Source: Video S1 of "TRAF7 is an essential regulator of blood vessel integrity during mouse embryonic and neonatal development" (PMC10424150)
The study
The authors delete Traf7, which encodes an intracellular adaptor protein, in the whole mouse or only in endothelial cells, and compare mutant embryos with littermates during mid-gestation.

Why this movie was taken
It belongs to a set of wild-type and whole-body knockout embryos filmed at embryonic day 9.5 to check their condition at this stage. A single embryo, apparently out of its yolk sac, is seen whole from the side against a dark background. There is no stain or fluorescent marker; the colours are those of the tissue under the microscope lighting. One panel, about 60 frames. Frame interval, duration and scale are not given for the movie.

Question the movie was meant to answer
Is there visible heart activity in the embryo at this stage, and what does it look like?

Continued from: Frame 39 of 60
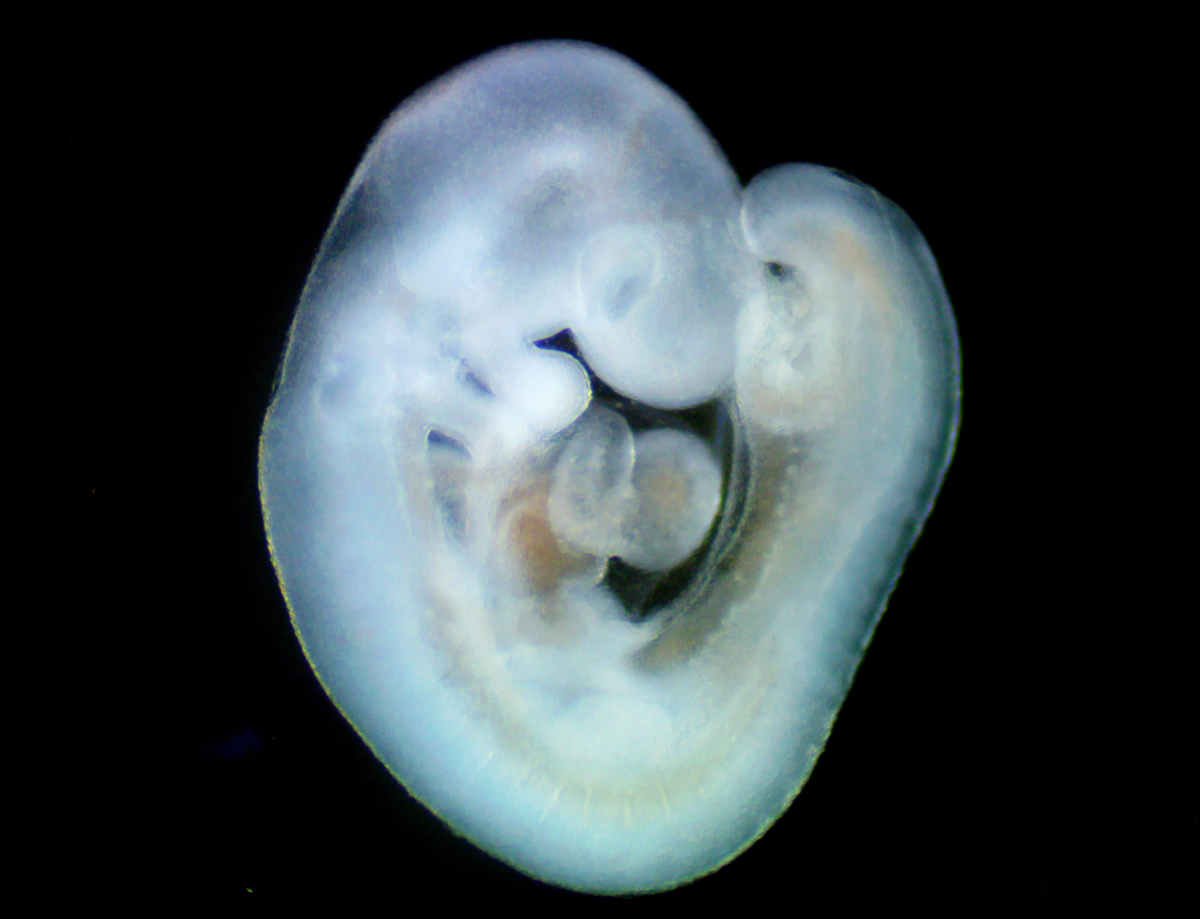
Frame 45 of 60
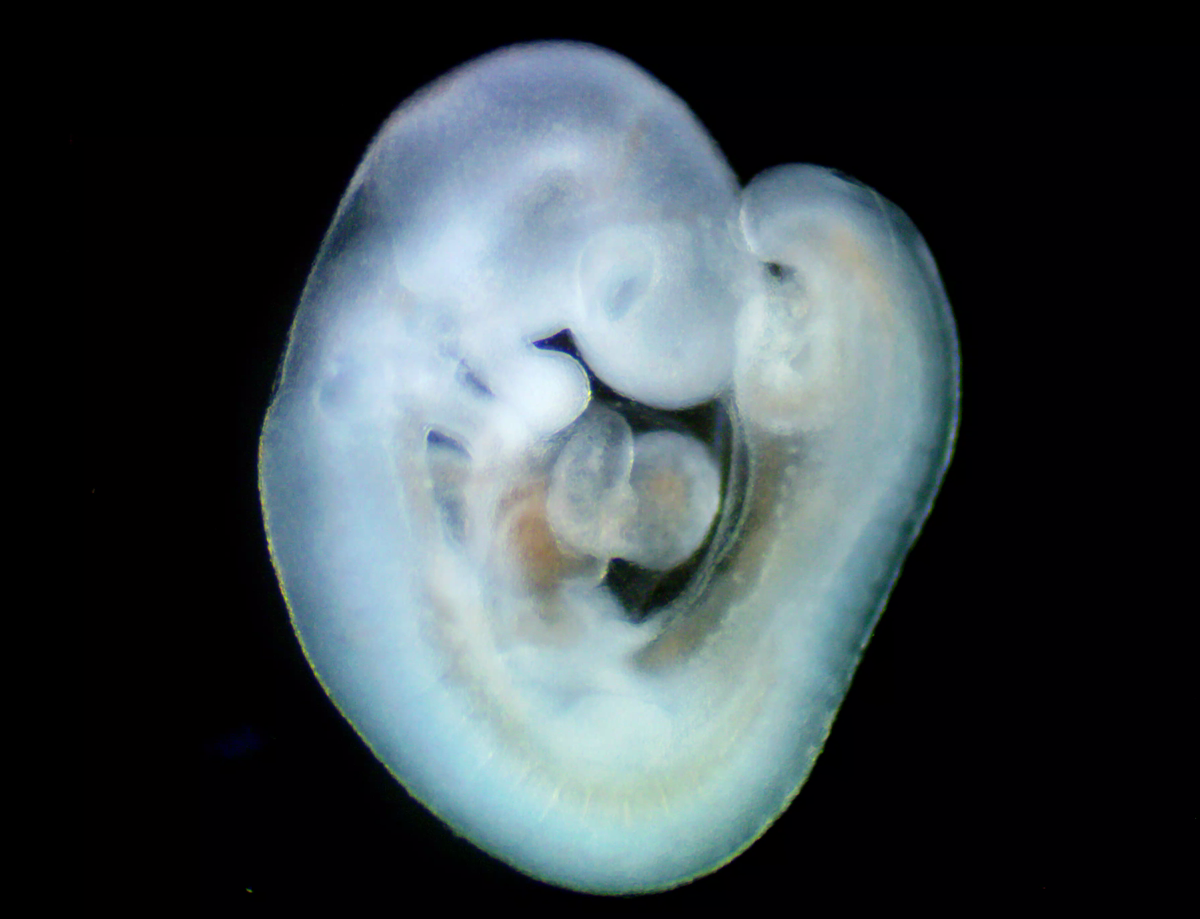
The myocardium is still being excited and still recovers, with no visible weakening. After the beat at 39 both lobes rest from frames 41 to 43. At frame 44 the outer lobe, probably left ventricle, has already shortened and the atrial-side border of the lobe beside the mandibular arch, probably outflow tract and right ventricle, has moved outward, but the crease between the lobes is almost at rest. By frame 45 the crease has swung toward the atrial side too. A fast change after a long quiet phase fits contraction following relaxation and filling, and the order again fits contraction of the outer lobe before the outflow side. Frames 39 and 45 lie six frames apart, as expected from the earlier beats.

Warm tint at the lower junction and in the atrial region rises at 44 and is strong at 45, while the blood-tinted core of the outer lobe looks slightly more compact. Erythroid cells gathered by the squeeze or rotated walls could both do this. The caudal blood band shows no lasting pooling or loss, so the pump looks stable, but net flow remains unproven.

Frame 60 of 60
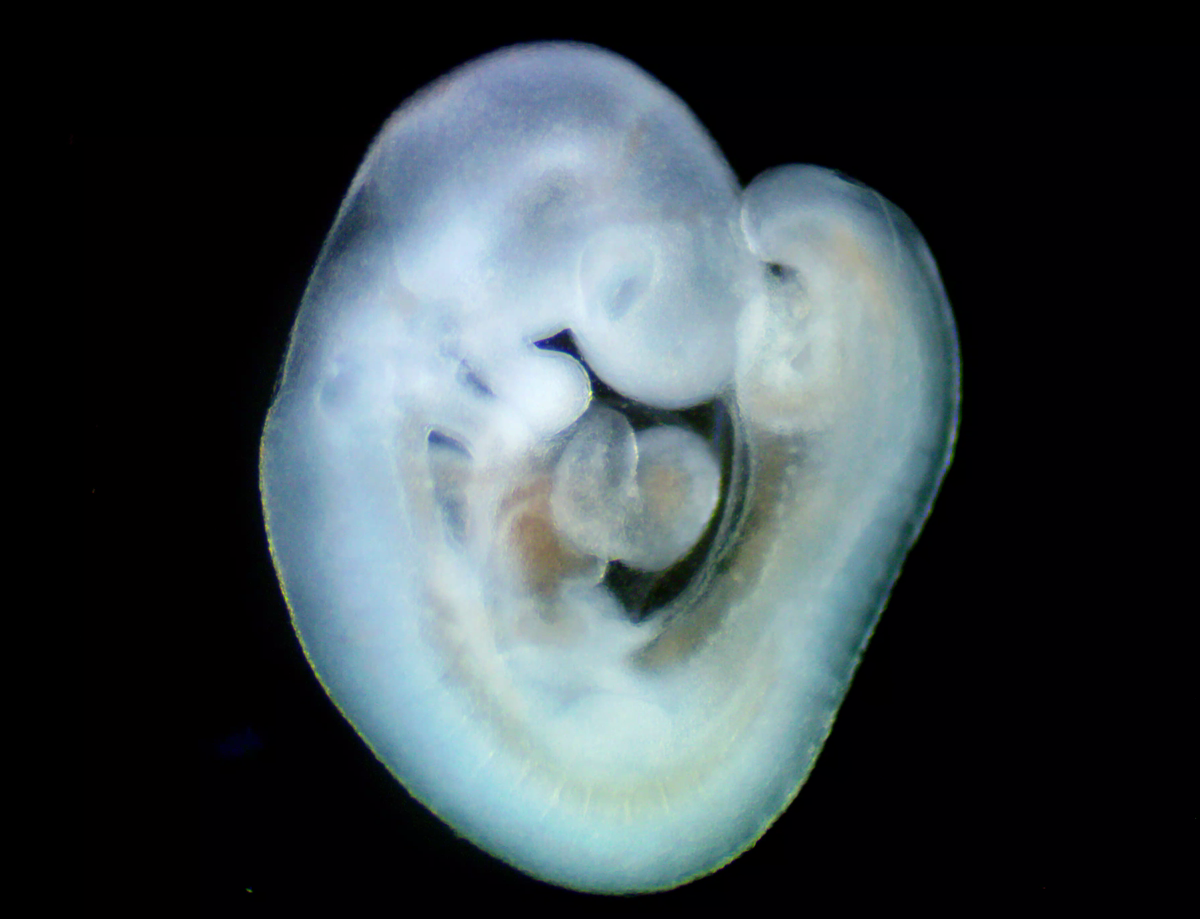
The heart is still beating as the movie ends, so pacemaker excitation and myocardial recovery persist throughout the recording. After frame 45 the lobes rest, beat again at frames 51–52, rest from 53 to 56 and beat once more at 57–58, before relaxing by 59 and 60. The three beats from 45 on are six to seven frames apart. Contraction is thus brief, and relaxation restores nearly the same shape within one or two frames.

At frame 57 the outer lobe, probably left ventricle, has shortened while the crease of the lobe beside the mandibular arch, probably outflow tract and right ventricle, has hardly moved; at 58 the crease has swung toward the atrial side. This repeats the outer-to-inner order of earlier beats. Warm tint at the lower junction and in the atrial region is present at 51 and 57 and almost gone from the junction at 52 and 58, so it again marks early contraction. Erythroid cells passing through or a turning wall could cause it. Without pooling, lasting dilation or clear weakening, the pump appears stable. The movie therefore shows repeated, coordinated heart activity, but not its true rate, forward flow or the embryo's genotype.

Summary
An embryonic day 9.5 mouse heart is a looped tube. In other work, pacemaker cells at its venous end start a wave that spreads through the myocardium, while endocardial cushions limit backflow. Here the heart beat throughout, with brief excursions at frames 1, 7–8, 14, 20, 26–27, 32–33, 38–39, 44–45, 51–52 and 57–58, about 6.3 frames apart. The movie opened in a beat.

In each beat the outer lobe, probably left ventricle, becomes about 5% shorter and bulges low down toward the trunk, while the lobe beside the mandibular arch, probably outflow tract and right ventricle, swings toward the atrial side with almost no change in width. Both rest for the longer part of the cycle (frames 4 and 60). The brief state is probably contraction, but chamber volume is not seen. Excursions varied with where frames fell in the beat but showed no clear decline, arch and eye stayed still, and haemoglobin-bearing cells remained in the heart, atrial region and caudal trunk.

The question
Yes, heart activity is visible: the myocardium deforms repeatedly and regularly, with a brief excursion, quick recovery and a longer quiet phase. Frames 1 and 20 show the brief state and frames 4 and 60 the long one. Frames 44–45 and 57–59 catch the transitions, and the kymograph shows the recurrence. Tissue away from the heart stays still, which excludes drift; only the body wall facing the heart is nudged slightly.

The movie also shows part of the sequence: at frames 32, 38, 44 and 57 the outer lobe has shortened while the crease of the inner lobe is still almost at rest, and the crease follows a frame later. It gives no true rate without a frame interval, and sparse sampling could disguise a faster beat; in culture, hearts of this stage beat about 110 times a minute (PMC3229565). It does not resolve atrial contraction, ejection or net flow. A single unlabelled embryo cannot reveal an effect of Traf7.

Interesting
1. The outer lobe contracts slightly before the outflow side moves. This fits a wave from left ventricle toward outflow tract, where conduction is slower in mouse embryos of about this stage (PMC7403774), but the inner lobe could also be pulled passively as the loop twists. The order is fairly certain, its cause is not. Fast calcium or voltage imaging would separate the two.

2. A warm tint appears early in the beat at the lower junction between the lobes and in the blood-rich region behind the heart (clear at frames 1, 20, 26, 45, 51 and 57), and is almost gone from the junction a frame later while the inner lobe is still displaced (27, 52, 58). Erythroid cells might be passing through the loop and filling the atrium during ventricular contraction, or the walls might turn to expose deeper blood. The recurrence is fairly certain, the meaning uncertain. Fluorescent erythroid cells tracked at high speed would show whether they move forward or oscillate.

3. The caudal blood band shows no clear change of tint with the beat, although the atrial region does. Blood may be stagnant after the yolk sac vessels were cut, or flow may be invisible at this resolution. I am unsure which. Doppler measurements or cell tracking in embryos with yolk sac circulation intact and after its removal would test this.

